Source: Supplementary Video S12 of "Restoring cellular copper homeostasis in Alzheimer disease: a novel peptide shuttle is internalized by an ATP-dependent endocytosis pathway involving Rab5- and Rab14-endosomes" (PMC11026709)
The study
The authors designed a peptide, AKH-αR5W4, that binds copper(II) and carries a cell-penetrating sequence, intended to bring copper into cells in Alzheimer disease. They test how it enters cultured cells and which compartments it passes through.

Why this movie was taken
To compare the peptide with one compartment marker in living PC12 cells, a neuronal cell model. Red is the peptide labelled with Rhodamine B; green is transiently expressed Rab14-GFP, a marker of a subset of early endosomes and the trans-Golgi network. Red and green overlap appears yellow. Cells received 10 µM peptide for 5 min before imaging. Single-panel confocal movie. The printed clock, in minutes after peptide wash-out, runs from 00:00 to 19:50, about 10 s per frame over 120 frames, although the caption list says every 30 s. No scale is given.

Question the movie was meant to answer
Does the peptide signal coincide with Rab14-GFP structures in these cells, and does this change over time?

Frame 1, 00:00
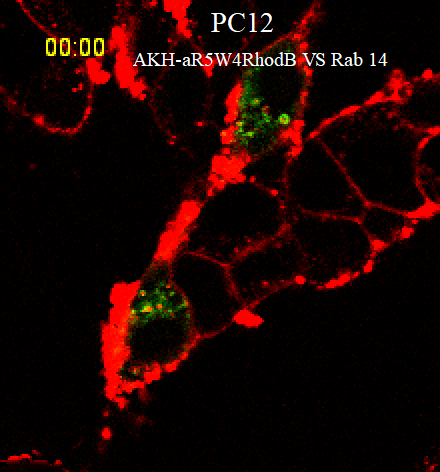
These PC12 cells are at the very start of peptide uptake: most AKH-αR5W4 is still at the cell surface, and a small fraction already seems to be inside. The peptide's cell-penetrating part is rich in arginine and tryptophan. In related peptides, arginines bind anionic surface sugars and lipids while tryptophans insert into the bilayer, and entry follows by endocytosis, direct crossing of the membrane, or both. Here the peptide traces the plasma membranes, thinly where neighbours touch and in thick deposits along exposed edges, probably peptide clustered or aggregated on the surface. Interiors are mostly dark, so there is no sign of massive flooding of the cytosol.

Two cells express Rab14-GFP, a GTPase that, when active, sits on membranes trafficking between early endosomes and the trans-Golgi network. Its vesicles crowd beside the dark, unlabelled nucleus, over a weaker haze that may be cytosolic Rab14. Several puncta in the lower cell, and a few in the upper, already carry both signals, suggesting that some peptide reached Rab14 compartments during the 5 min loading. Near the saturated deposits, overlap could instead be surface peptide blurred into the same optical section. The movie will test whether this shared population grows, persists or separates.

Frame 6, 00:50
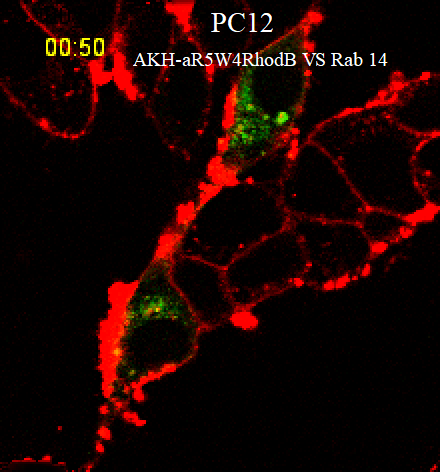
Rab14 membranes in the upper cell appear to enclose peptide. Beside its nucleus, one large vesicle keeps a Rab14 rim around a peptide-containing centre through the first 40 s, and by 00:30 to 00:40 a couple of neighbours also look like Rab14 rings with some peptide inside. That arrangement fits cargo in the lumen of an endosome, and for these vesicles it argues against mere blur from the surface deposits. Probably they are enlarged or fused early endosomes, though no fusion is visible.

In the lower cell, the shared puncta beside the nucleus persist and shuffle locally, as trafficking vesicles do, without clear growth in number.

At 00:50 cell outlines, surface deposits and Rab14 patterns change together in a single step, so the optical section probably shifted. The large vesicle turning solid, and the fainter shared puncta, therefore cannot be read as peptide leaving. Most peptide still sits at the cell surface.

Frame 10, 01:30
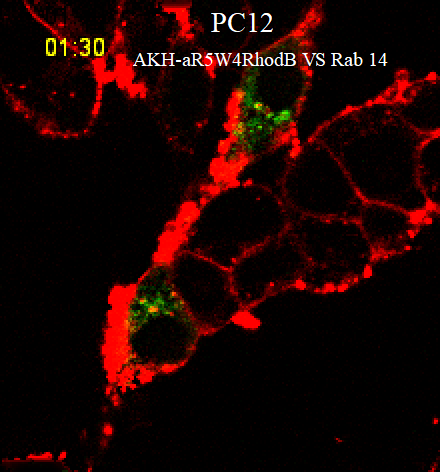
Peptide is now concentrated in a few Rab14-positive structures rather than spread across the whole compartment. In the lower cell, one cluster just above the nucleus carries both signals from 00:50 to 01:30 and stays almost in place, while much of the surrounding Rab14 network shows little peptide. By 01:20 to 01:30 a few more shared puncta stand out on either side of it. This fits cargo held in or delivered to a perinuclear sorting endosome, though Golgi-near Rab14 membranes are equally possible, and the marker cannot separate them.

In the upper cell, the large bright Rab14 body goes from round to elongated, perhaps by tubulation or by a neighbour docking. It still carries some peptide, but about a quarter less than in the first 40 s while its Rab14 signal is unchanged, and the distinct peptide centre is gone. Smaller puncta nearby carry both.

Cell outlines and surface deposits still shift, so the gain in shared puncta and the weaker peptide in the large body may partly reflect a changing optical section. Nuclei and nearly all cytosol stay dark, and most peptide remains at the surface.

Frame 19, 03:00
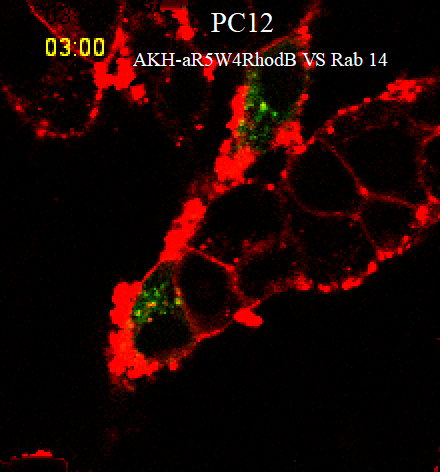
In the lower cell, peptide stays in the Rab14-positive cluster above the nucleus for more than another minute. The cluster holds its place through 02:40, which favours cargo retained in a slow-moving sorting compartment over vesicles merely passing each other. By 03:00 it looks smaller and broken into separate puncta, while shared puncta along the border with the neighbouring cell have brightened since about 02:30. Peptide may be redistributing, or new endosomes may be arriving from that membrane, but no vesicle can be followed between the two sites.

In the upper cell, the elongated Rab14 body fades by about 02:00. A compact body nearer the nucleus remains, now dominated by Rab14 with little clear peptide. Cell outlines and the nuclear profile also change, so a shifted optical section could explain part of both changes.

Cells without visible Rab14-GFP, especially the one at upper left, show more small internal peptide puncta, so vesicular uptake probably does not depend on Rab14 overexpression. Most peptide remains at the surface.

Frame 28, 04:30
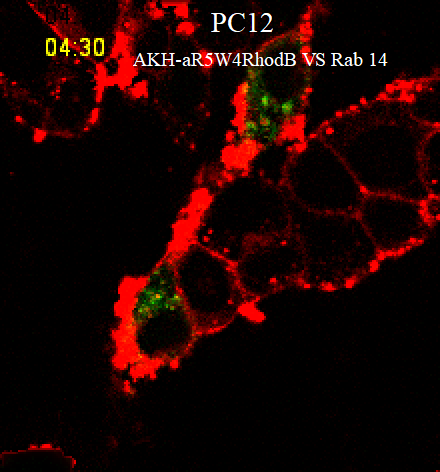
Peptide remains in Rab14-positive compartments of both expressing cells, with no clear net gain or loss. In the lower cell, shared puncta line up just above the nucleus, stand out most from 03:30 to 04:20, then fade at 04:30. The surface deposits change shape over the same period and partly revert, so the optical section probably moved and came back. The breakup of this cluster noted at 03:00 is therefore better read as a focus effect than as peptide redistributing.

In the upper cell, a second large Rab14 body becomes prominent beside the first from 03:30 and carries some peptide signal, clearest around 03:40 to 04:20. It may be an endosome moving into view, and no fusion is visible. Smaller Rab14-edged vesicles lower in this cell show peptide-rich centres, again suggesting cargo in the lumen.

A different route may be opening in the lower cell's neighbour, which shows no Rab14-GFP. Diffuse peptide now fills a thin band of cytoplasm beneath its nucleus, where the cell was dark at the start, and a faint central spot stands out inside the otherwise dark nucleus. Slow entry into the cytosol with weak nucleolar binding would look like this, though unresolved vesicles could add to the haze. The other nuclei stay dark and the surface pool remains dominant.

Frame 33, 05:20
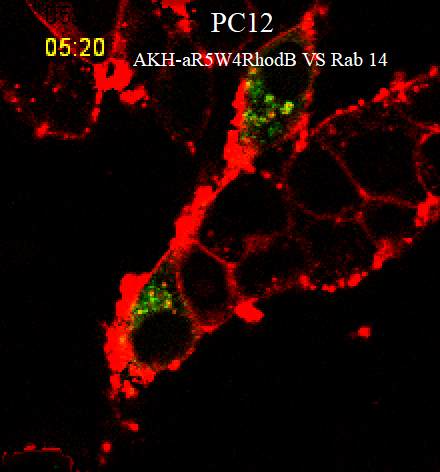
The large Rab14 body beside the upper cell's nucleus becomes richer in peptide. Its mixed signal, already visible around 04:00, is weak at 04:40 and then about doubles by 05:20, while its Rab14 signal rises only slightly. Nearby, a Rab14-edged vesicle again holds a peptide-rich centre. Peptide delivery into an enlarged endosome, by fusion with smaller carriers, would produce this, but no fusion is visible.

In the lower cell, shared puncta persist above the nucleus throughout and sharpen by 05:20, rearranging over short distances. They remain a minority within the Rab14 network.

A moving optical section could still explain part of the gain, because the lower nucleus widens and the surface deposits change shape. A peptide speck outside the cells shifts by about a third of a cell width between 05:00 and 05:20, so it is an aggregate floating in the medium rather than cargo or substrate. The overlap is better evidence that peptide occupies these compartments than that more is entering them. Surface peptide still dominates, and nuclei stay dark apart from the faint central spot in the lower cell's neighbour.

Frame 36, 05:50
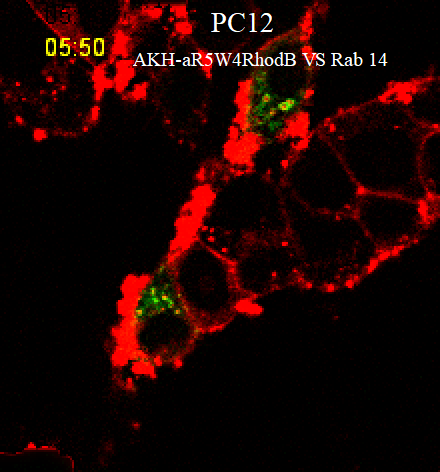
Peptide remains inside Rab14-positive vesicles, and the upper cell gives the clearest view of it. The large shared body beside its nucleus is compact until 05:40, then at 05:50 appears elongated, with a Rab14-rich edge around a peptide-containing centre, and a smaller vesicle nearby has the same arrangement. That supports lumenal cargo in enlarged endosomes. The new shape could reflect tubulation or two touching vesicles, but a different slice through the same body is just as likely.

At 05:50 the lower cell's nuclear profile shrinks and the surface deposits change together, so the optical section probably moved again. Shared puncta above that nucleus nevertheless persist, rearranged over short distances. Peptide puncta beside the border of the neighbouring cell without visible Rab14-GFP, now sharper, may likewise have come into view rather than just formed.

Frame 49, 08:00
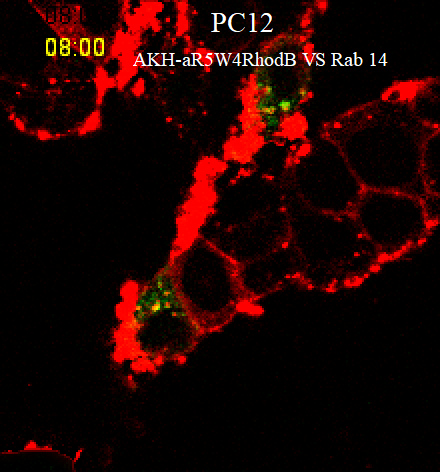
Peptide stays in Rab14-positive vesicles for at least two more minutes, which suggests retention rather than rapid transit. In the upper cell, the large shared body keeps its place beside the nucleus, still elongated at 06:30 but compact by 07:00. Surface deposits change less over that step, so the rounding may be real, for example a tubule retracting or two touching vesicles shifting, although a new slice remains possible. Its peptide signal now averages about nine tenths of its Rab14 signal, against about half in the large body seen at this site during the first 40 s. If it is the same body, it has probably gained cargo, although a different slice could also change the ratio. Through 07:20 to 07:40, smaller neighbours keep Rab14-rich edges around peptide-containing centres, so lumenal cargo is not limited to one vesicle.

In the lower cell, shared puncta rearrange but remain a minority; at 08:00 one stands out close to the nucleus.

Between 07:40 and 08:00 the surface deposits and cell outlines shift together, and the peptide puncta near the unlabelled neighbour's border become fewer. The optical section probably moved, so this loss does not show onward trafficking. The lower cell's neighbour keeps its cytoplasmic peptide haze and faint nuclear spot. Surface peptide still dominates, and the number of shared puncta does not clearly grow.

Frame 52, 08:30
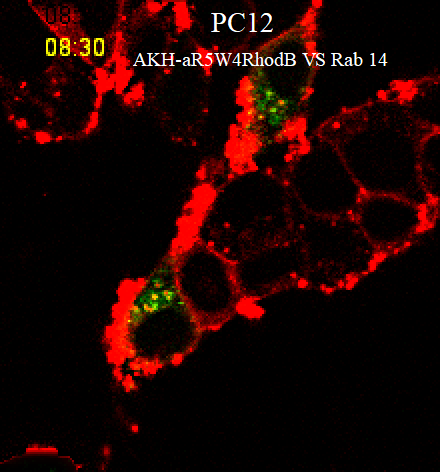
Peptide-carrying Rab14 vesicles occupy more than one level of these cells. Little changes until 08:10. At 08:20 the surface deposits break up, cell outlines shift and the lower cell's nucleus then looks wider and cleaner-edged, all consistent with the optical section having moved again. In this slice, the upper cell's bright shared body gives way to several smaller puncta beside the nucleus, some with both signals. That is no evidence for fission, because the body may simply lie outside the section.

In the lower cell, the Rab14 network above the nucleus contains more numerous shared puncta, and by 08:30 several look like Rab14 rings around peptide-rich centres. Lumenal cargo is therefore seen in both expressing cells. My earlier description of shared puncta as a minority in this cell probably depended on the slice. The sudden gain is too closely tied to the shift to count as new uptake.

The lower cell's neighbour does gain peptide independently of this shift. Its cytoplasmic haze is clearly denser at 08:30 than in an earlier slice at a similar level around 04:00, which favours continuing entry. Surface peptide still dominates.

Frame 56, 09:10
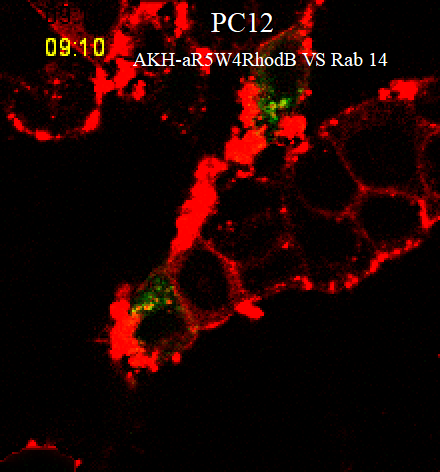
Peptide is held in Rab14-positive vesicles on the scale of tens of seconds. From 08:30 to 09:00 the surface deposits and nuclear outlines barely change, so the section is nearly constant. Over that time the lower cell's shared puncta stay above its nucleus and only jostle locally, several keeping peptide-rich centres. Vesicles tethered or confined near the Golgi would behave this way, and there is no steady gain or loss.

At 09:10 these puncta form a row along the nuclear edge while the nuclear profile shrinks and the deposits change shape, so the section probably moved again. In the upper cell, a bright, irregular body carrying both signals appears beside the nucleus, consistent with the earlier shared body having been out of section rather than split.

The unlabelled neighbour of the lower cell keeps its peptide haze around the nucleus and a faint central nuclear signal. Some peptide has probably reached the cytosol and nucleolus. A rhodamine-labelled TAT peptide also collects at nucleoli once it is released into the cell (PMC3056768), although another study found that most arginine-rich carriers do not concentrate there (PMC6109075). Out-of-focus light remains possible, but would not readily give a compact central spot.

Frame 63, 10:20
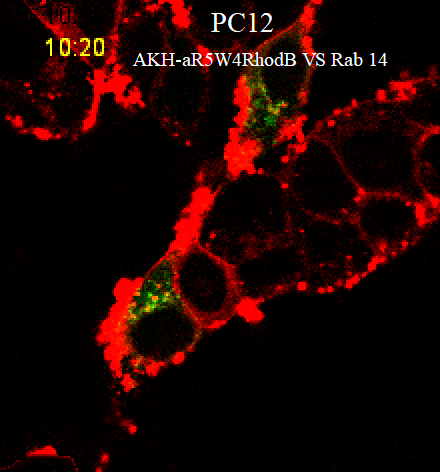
Rab14-positive vesicles go on holding peptide for another minute without clear net gain. In the upper cell, the shared body beside the nucleus stays in place from 09:10 to 10:10 while its lobes draw into a more compact, strongly mixed patch by about 09:40. Since the surface deposits change only modestly over that time, vesicles clustering or a tubule retracting are plausible. In the lower cell, shared puncta jostle above the nucleus without leaving it.

At 10:20 the deposits, cell outlines and several nuclear profiles change in one step, so the optical section probably moved. Both expressing cells then show a broader Rab14 network with scattered shared puncta, much as at 08:30. This fits a level richer in these vesicles better than a burst of uptake or fission of the upper body.

The lower cell's unlabelled neighbour keeps its perinuclear peptide haze and faint central nuclear signal across this shift, while nearby nuclei stay darker. That slightly favours some peptide inside this cell's cytosol and nucleus, but does not exclude out-of-focus light.

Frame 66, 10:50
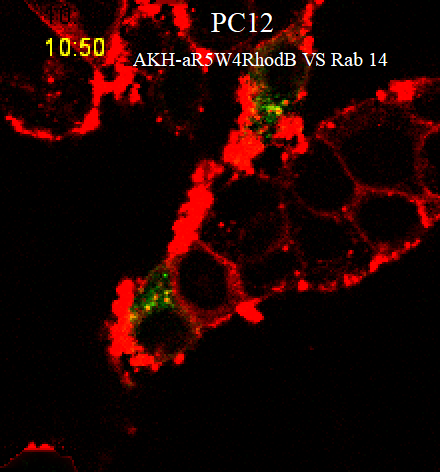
The two expressing cells go on holding peptide in Rab14-positive vesicles, and the amount shared shows no clear trend. In the upper cell, Rab14 membranes are spread broadly until 10:30. Shared signal then gathers beside the nucleus at 10:40 and forms a compact, bright patch by 10:50, close to where the earlier shared body lay. Its return supports a long-lived peptide-containing structure that left and re-entered the section, although vesicles may also have clustered.

In the lower cell, shared puncta stay above the nucleus throughout but look fewer by 10:50. Its nuclear profile shrinks and hazes, the surface deposits change shape, and peptide puncta sharpen in the large unlabelled cell between the two expressers. The section therefore probably moved over the last two frames, and neither change demonstrates loss or uptake.

That nuclear haze, in a profile cut nearer its edge, shows how out-of-plane light can mimic nuclear peptide, so the neighbour's faint nuclear signal remains unresolved. Surface peptide still dominates.

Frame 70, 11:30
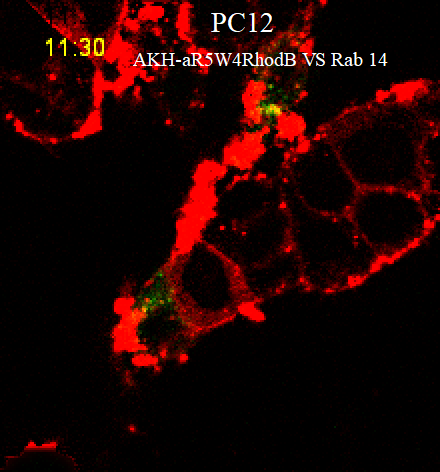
The upper cell keeps peptide in its Rab14-positive structure for another 40 s. The compact patch beside the nucleus holds its place and stays strongly mixed through 11:30, while the surrounding Rab14 signal thins. Stable position with continued overlap favours a retained, slow-moving endosome or vesicle cluster over a chance crossing of carriers, although the nearby surface deposits could add some peptide signal.

In the lower cell, Rab14 membranes remain above the nucleus, but distinct shared puncta become fewer and dimmer, most clearly by 11:30. The nuclear profile shrinks and becomes irregular over the same interval, so the section is probably drifting gradually, and peptide loss or recycling cannot be inferred.

That cell's unlabelled neighbour shows a broader band of peptide haze, partly because this slice cuts more cytoplasm and less nucleus. The band is also denser than in slices of similar level earlier in the movie, which favours slow cytosolic entry, with unresolved vesicles as an alternative. Its nucleus stays much darker than the cytoplasm, and the faint central spot is weaker here. Light spilling in from the brighter cytoplasm should have strengthened that spot, so it more likely belongs to a nuclear structure lying at another level. Surface peptide still dominates.

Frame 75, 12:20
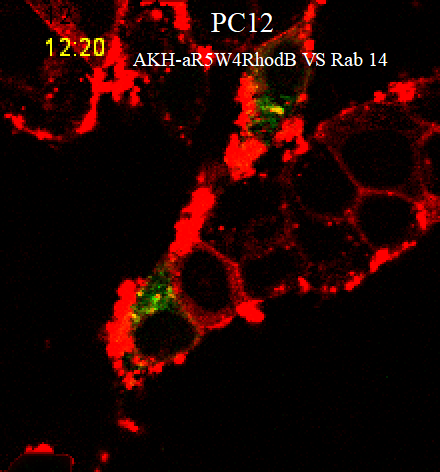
The upper cell still holds peptide in its Rab14-positive structure, now for about 100 s since it reappeared at 10:40. The patch stays beside the surface deposits and keeps its strong mixed signal, but changes from irregular at 11:30 to a short bar by 12:20. Tubulation or vesicles lining up could produce this, as could a new slice through the same body. Persistence while the deposits next to it recede makes glare from surface peptide a less likely source of the overlap.

In the lower cell, Rab14 membranes and shared puncta above the nucleus become conspicuous again from 11:50, while the nucleus turns wider and sharper-edged. The section has probably moved back, so the dimming at 11:30 was not peptide loss, and this recovery is not new uptake. The faint mixed rim along this cell's border probably combines surface peptide with Rab14 in thin adjacent cytoplasm, rather than endosomes.

The unlabelled neighbour's haze forms a narrower band in this slice, but the cytoplasm next to its nucleus does not dim. It is about three quarters brighter than at a similar level near 02:10. Focus therefore sets the width of the band, while the underlying filling of the cytoplasm persists.

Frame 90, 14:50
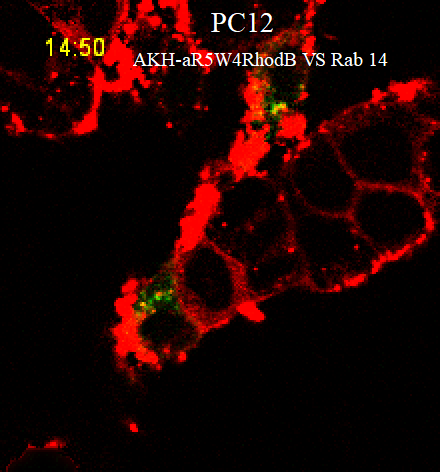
Both expressing cells keep peptide in Rab14-positive vesicles, with no sign that the shared pool is filling or emptying. Until 14:20 the surface deposits and nuclear outlines change only modestly. Over those two minutes the lower cell's shared puncta rearrange above its nucleus without dispersing, consistent with cargo retained in slow-moving endosomes or Golgi-near membranes. In the upper cell, the bar beside the nucleus looks short at 13:10, is back at 13:20 to 13:30, and from 13:40 to 14:40 is reduced to a smaller mixed spot amid a broad, speckled Rab14 network. Retraction of a tubule or separation of clustered vesicles could do this, but the brief dip and return make slight focus drift at least as likely.

At 14:50 the upper cell shows a compact, bright mixed patch again, while the lower cell's nucleus shrinks, its shared puncta become fewer, and the unlabelled neighbour's peptide haze broadens. Much the same combination appeared around 11:30, so the section has probably returned to a similar level. At that level the neighbour's cytoplasm is now somewhat brighter than it was at 11:30, so its haze varies with the slice and also keeps accumulating. That supports progressive cytosolic entry in this cell, by leakage across the membrane or escape from endosomes. Surface peptide still dominates.

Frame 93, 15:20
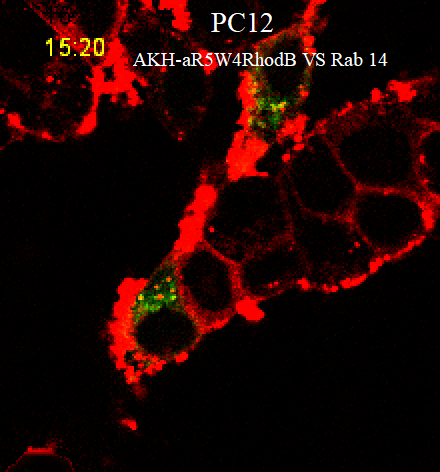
The upper cell keeps peptide in its Rab14-positive structure while more of the surrounding Rab14 network comes into the section. The mixed patch beside the nucleus holds its position through all 30 s, thinning from a compact cluster to a small, slightly elongated group by 15:20. Because it stays as the surface deposits recede and the cell outlines shift, it probably extends through some depth, as an enlarged endosome or a cluster of vesicles would. The thinning could be vesicles rearranging or a cut through its edge, and does not show peptide leaving.

In the lower cell, several peptide-rich puncta stand out within the Rab14 network as its nucleus steadily widens and sharpens. This reverses the 14:50 pattern, so a gradual return of focus explains the apparent gain better than new uptake. Its unlabelled neighbour shows a narrower band of haze in this slice, but its cytoplasm stays filled with peptide right up to the nucleus, almost as brightly as at 14:50. A membrane cut at a slant would not keep this up across levels, so the haze is better read as peptide inside the cell. Surface peptide still dominates.

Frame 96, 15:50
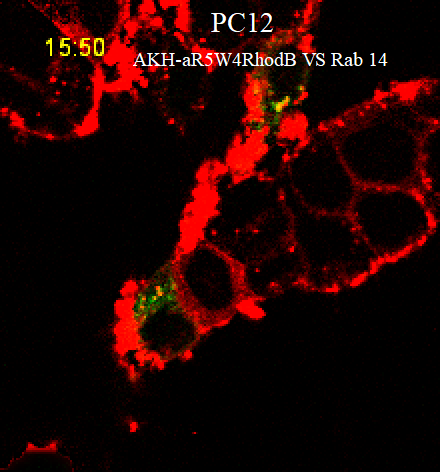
The upper cell still holds peptide in its Rab14-positive structure, which stays beside the nucleus and changes from a loose group to a bright, oblique bar with strongly mixed signal by 15:50. Vesicles lining up or a short tubule extending could produce this shape. However, the Rab14 network around it thins gradually over the same 30 s, and the gap in the surface deposit along the neighbouring cell fills in. The section is therefore probably drifting back toward the level seen at 14:50, where this patch was also compact and bright. Its repeated return at similar levels fits a long-lived endosome or vesicle cluster better than repeated new delivery.

In the lower cell, shared puncta become fewer and collect into a small group above the nucleus, whose outline shrinks and blurs, so peptide loss cannot be inferred. Peptide puncta become clearer in the large cell between the expressers and in the upper-left cell, neither with visible Rab14-GFP. They fit internalised vesicles coming into section, with new uptake not excluded.

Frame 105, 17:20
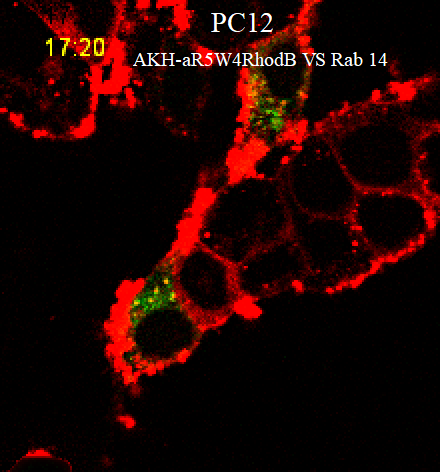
Both expressing cells keep peptide in Rab14-positive vesicles, and the shared pool again shows no steady filling or emptying. In the upper cell, the mixed bar holds its place beside the nucleus until 17:00, with only small changes in shape while the surface deposits stay nearly constant. That favours a retained endosome or vesicle cluster over passing carriers. In the lower cell, shared puncta jostle above the nucleus without dispersing.

By 17:20 the section has probably moved: the deposits thin, the lower nucleus widens and sharpens, and the large cell between the expressers shows a broad dark nucleus in place of its internal peptide puncta. The upper bar gives way to a speckled network containing a mostly Rab14-only patch, while the lower cell shows a broader network with more shared puncta. Neither change demonstrates fission, unloading or new uptake. Rab14 membranes low in peptide beside peptide-bearing ones do indicate that only part of the compartment carries visible cargo. Surface peptide still dominates.

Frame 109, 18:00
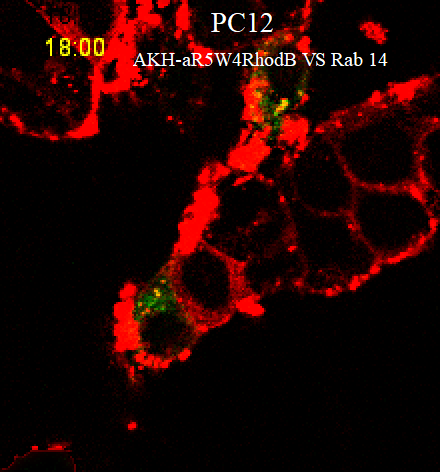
The upper cell's peptide-containing Rab14 structure comes back into view, again as an oblique bar beside the nucleus. It starts as a small mixed spot at 17:40 and is bright and elongated by 18:00. The Rab14-dominated patch seen at 17:20 remains just below it through 17:50 and then fades, so the bar looks like a separate structure rather than that patch filling with peptide. Loaded and peptide-poor Rab14 membranes therefore lie side by side.

The rest of the cluster points to gradual focus drift. Surface deposits fill in between the upper cell and its neighbour, the lower nucleus shrinks and blurs, and internal peptide signal replaces the broad dark nucleus of the large cell between the expressers. The lower cell's fewer shared puncta therefore do not show unloading, and the bar's return fits a retained endosome or vesicle cluster better than fresh delivery.

A peptide clump shows again outside the cells from 17:40, as it has on and off since about 13:00, so it is probably an aggregate floating in the medium. Surface peptide still dominates.

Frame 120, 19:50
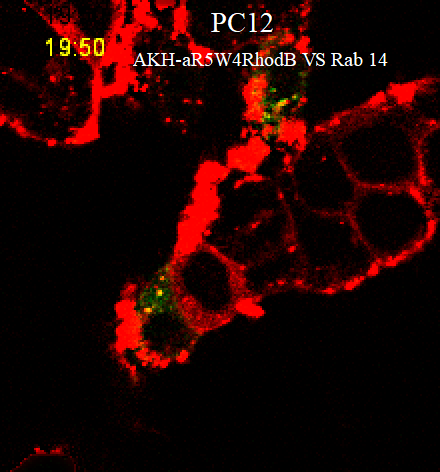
The PC12 cells end the movie still holding peptide in Rab14-positive vesicles, and the number of shared puncta shows no steady trend. In the upper cell, the mixed bar beside the nucleus is bright at 18:20, gives way to a speckled network with a Rab14-dominated patch by 18:40 to 19:00, then returns at nearly the same place at 19:10 and persists, thinner, to 19:50. The surface deposits recede and refill in step, so this is probably another focus excursion past a retained endosome or vesicle cluster, not unloading and reloading.

The lower cell shows more shared puncta at 18:40 to 19:00, then only a few bright ones as its nucleus shrinks. Its unlabelled neighbour does change for good: its cytoplasm is filled with diffuse peptide at every level crossed, about twice as bright beside the nucleus at 19:00 as in a similar slice at 02:10, while the nucleus stays much darker. Two cells at the far side of the cluster show a fainter rise of the same kind. Gradual cytosolic entry, fed by the surface pool or by leaking endosomes, is the most likely reading, with unresolved vesicles as an alternative.

Peptide therefore coincides with part of the Rab14 compartment from the first minutes onward. The marker cannot distinguish early endosomes from trans-Golgi membranes, and most peptide remains at the surface after 20 minutes.

